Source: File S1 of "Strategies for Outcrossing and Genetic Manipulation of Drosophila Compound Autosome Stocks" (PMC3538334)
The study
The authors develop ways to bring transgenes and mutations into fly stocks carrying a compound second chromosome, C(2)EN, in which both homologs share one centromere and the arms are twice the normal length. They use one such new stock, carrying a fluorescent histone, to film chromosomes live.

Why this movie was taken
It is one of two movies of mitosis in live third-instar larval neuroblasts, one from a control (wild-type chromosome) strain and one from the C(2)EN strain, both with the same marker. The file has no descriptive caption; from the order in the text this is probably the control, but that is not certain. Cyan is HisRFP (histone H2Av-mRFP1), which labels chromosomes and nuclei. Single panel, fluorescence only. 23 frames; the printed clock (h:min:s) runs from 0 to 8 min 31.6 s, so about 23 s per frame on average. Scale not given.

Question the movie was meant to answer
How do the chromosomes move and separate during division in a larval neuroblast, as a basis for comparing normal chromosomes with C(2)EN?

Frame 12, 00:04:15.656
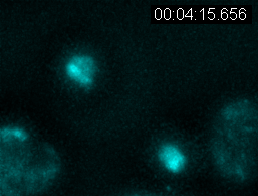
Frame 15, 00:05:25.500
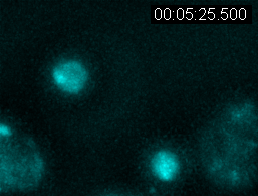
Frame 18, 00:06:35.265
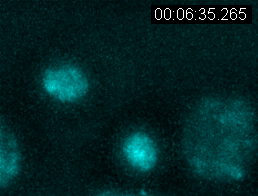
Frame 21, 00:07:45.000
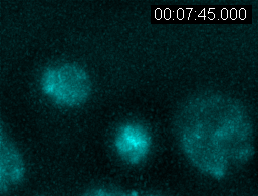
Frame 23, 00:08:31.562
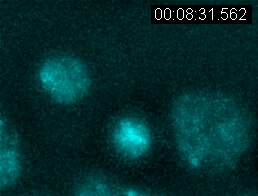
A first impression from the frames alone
Against a persistent tissue landmark, both daughter nuclei seem to move toward each other in telophase. The notes gave almost all the approach to the smaller nucleus and explained much of it by tissue moving in. A compact dot at the edge of the lower nucleus can be followed in most frames and drifts steadily sideways, much as the left interphase neighbour does early on, so it can serve as a drift reference. When its drift is subtracted by eye, the larger nucleus also advances toward its sister. The smaller one moves diagonally toward the neuroblast, with a component shared by neither the dot nor, to the same extent, the interphase nucleus beyond it. Bulk drift therefore explains less than was thought. Re-centring of nuclei after midzone disassembly, or relaxation of the neuroblast and ganglion mother cell after cytokinesis, gains support. The basis is rough eye tracking in one projected plane, and tilt would also shorten the distance.

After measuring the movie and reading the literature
Sister nuclei draw together after fly stem-cell division
In the one normal fly neural stem cell filmed, the two new nuclei ended up about a third closer together after division, partly because the small daughter cell pressed against its sister and partly because the large nucleus grew and shifted toward the middle of its cell.

What could not be tested comes first. There is one control cell, one projected plane, no microtubule or membrane marker, and the only other movie does not clearly repeat the effect. The cause therefore stays open.

When a larval neuroblast divides, anaphase drives the chromosome sets to opposite ends of a stretched cell and the furrow cuts off a small ganglion mother cell (GMC). The first reader asked whether both nuclei then really move back toward each other, or whether the tissue drifts.

In this 1 of 1 control division the approach is real. Separation holds at 131 px in frames 13-15 and falls to 90 px by frame 21, with little in-plane rotation; a second threshold gives the same 32%. The dot exists and drifts (-17,+4) px. Raw, the large nucleus hardly advances; with the dot subtracted it advances 11 px and its sister 30 px. The reader's eye estimate is confirmed, but the shares depend on the landmark: the right neighbour moves differently, and the large nucleus was already advancing against the dot before frame 15. The gap between neighbours on both sides changes by about -5%, not distinguishable from zero, too little to explain the fall.

The reader proposed nuclear re-centring or relaxation of the two cells. Figure 4A helps, because it shows DIC of this same division at moments matching frames 16 and about 21. The GMC goes from a sphere touching the neuroblast to one pressed against it. Eye-fitted outlines split the 38 px approach into 14 px of cell approach, 18 px of large-nucleus shift within its cell and 6 px for the small nucleus. With moderate reading errors all three stay positive; with doubled errors the first two do; with the largest errors tried the cell term includes zero. So both mechanisms contribute in this cell, but I do not rank them. About half the large nucleus's shift is growth on its inner side, in the published window of neuroblast nuclear growth (PMC8491657).

The C(2)EN division shows a 7% fall after the heads condense, partly regained by frame 21, with trailing arms and few landmarks as confounders. Tilt would need 47 degrees to do all the work; less is not excluded.

The paper shows the approach in Figure 4A but the text read does not mention it; Figure 1 has no telophase. What is left beyond PMC8491657 is the distance fall and its rough split. I judge it ordinary end-of-division geometry: correctly observed, in one cell, of modest interest.

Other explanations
(a) Tissue drift or convergence as the main cause, about 8%: the neighbour gap shrinks at most a few per cent and within noise. A push by the right neighbour, which moves left and up like the GMC, is not excluded as a contributor. (b) Tilt of the pair as the main cause, about 10%: needs 47 deg; the in-plane axis turns under 4 deg, both nuclei stay visible and grow, and DIC shows cell movement. Smaller tilt is not excluded. (c) Only the small nucleus moves, about 5%: true in raw coordinates; contradicted by the dot frame and by the large nucleus's shift within the cell in DIC. (d) Nuclear re-centring with no cell movement, about 5%: DIC shows the GMC pressing onto the neuroblast, although the largest error setting lets the measured cell term include zero. (e) Active pulling between nuclei by residual midzone, under 5%: untested and not needed.

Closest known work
Nearest: PMC8491657 (Roubinet 2021; passages opened): larval neuroblasts; nuclear sealing about 200 s after anaphase onset, then strong neuroblast nuclear growth until about 480 s; plots cell and nuclear length through mitosis. Same cell type and time window. Left as new: the fall in sister-nuclear distance and its split into cell and nuclear parts, which the passages read do not report. Its figures and videos were not viewed and may show it. PMC6138640 (Loyer & Januschke 2018; passages opened): lasting NB/GMC interface with midbody, and GMC movement in some cases; passages read follow no nuclei. PMC4544045 (passages opened): telophase about 5 min after anaphase onset, furrow positioning; no nuclear approach in passages read. PMC2893098 (passages opened): centrioles moving toward the bridge and back in mammalian cells; an analogue only. PMC3832664 (opened): searched terms not found. Searches 12, 13, 25-30, 32, 33 returned no paper that, by title and opening, reports this approach; they cover open papers only.

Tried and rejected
Circle fits to the faint neuroblast cytoplasm: usable in frames 9-17, fail from 18 on, so not used there. Right neighbour as reference before frame 18: cut by the frame edge. Affine neighbour fit in the C(2)EN movie: kept while 8 neighbours remain (residual 1-4 px), dropped from frame 16. Ranking the large-nucleus shift above cell approach: withdrawn after the error test. The earlier statement that the neighbour gap changes only 3%: replaced by the fit, about -5% and not distinguishable from zero. The two bright rods in frame 19 were left out of tracking.

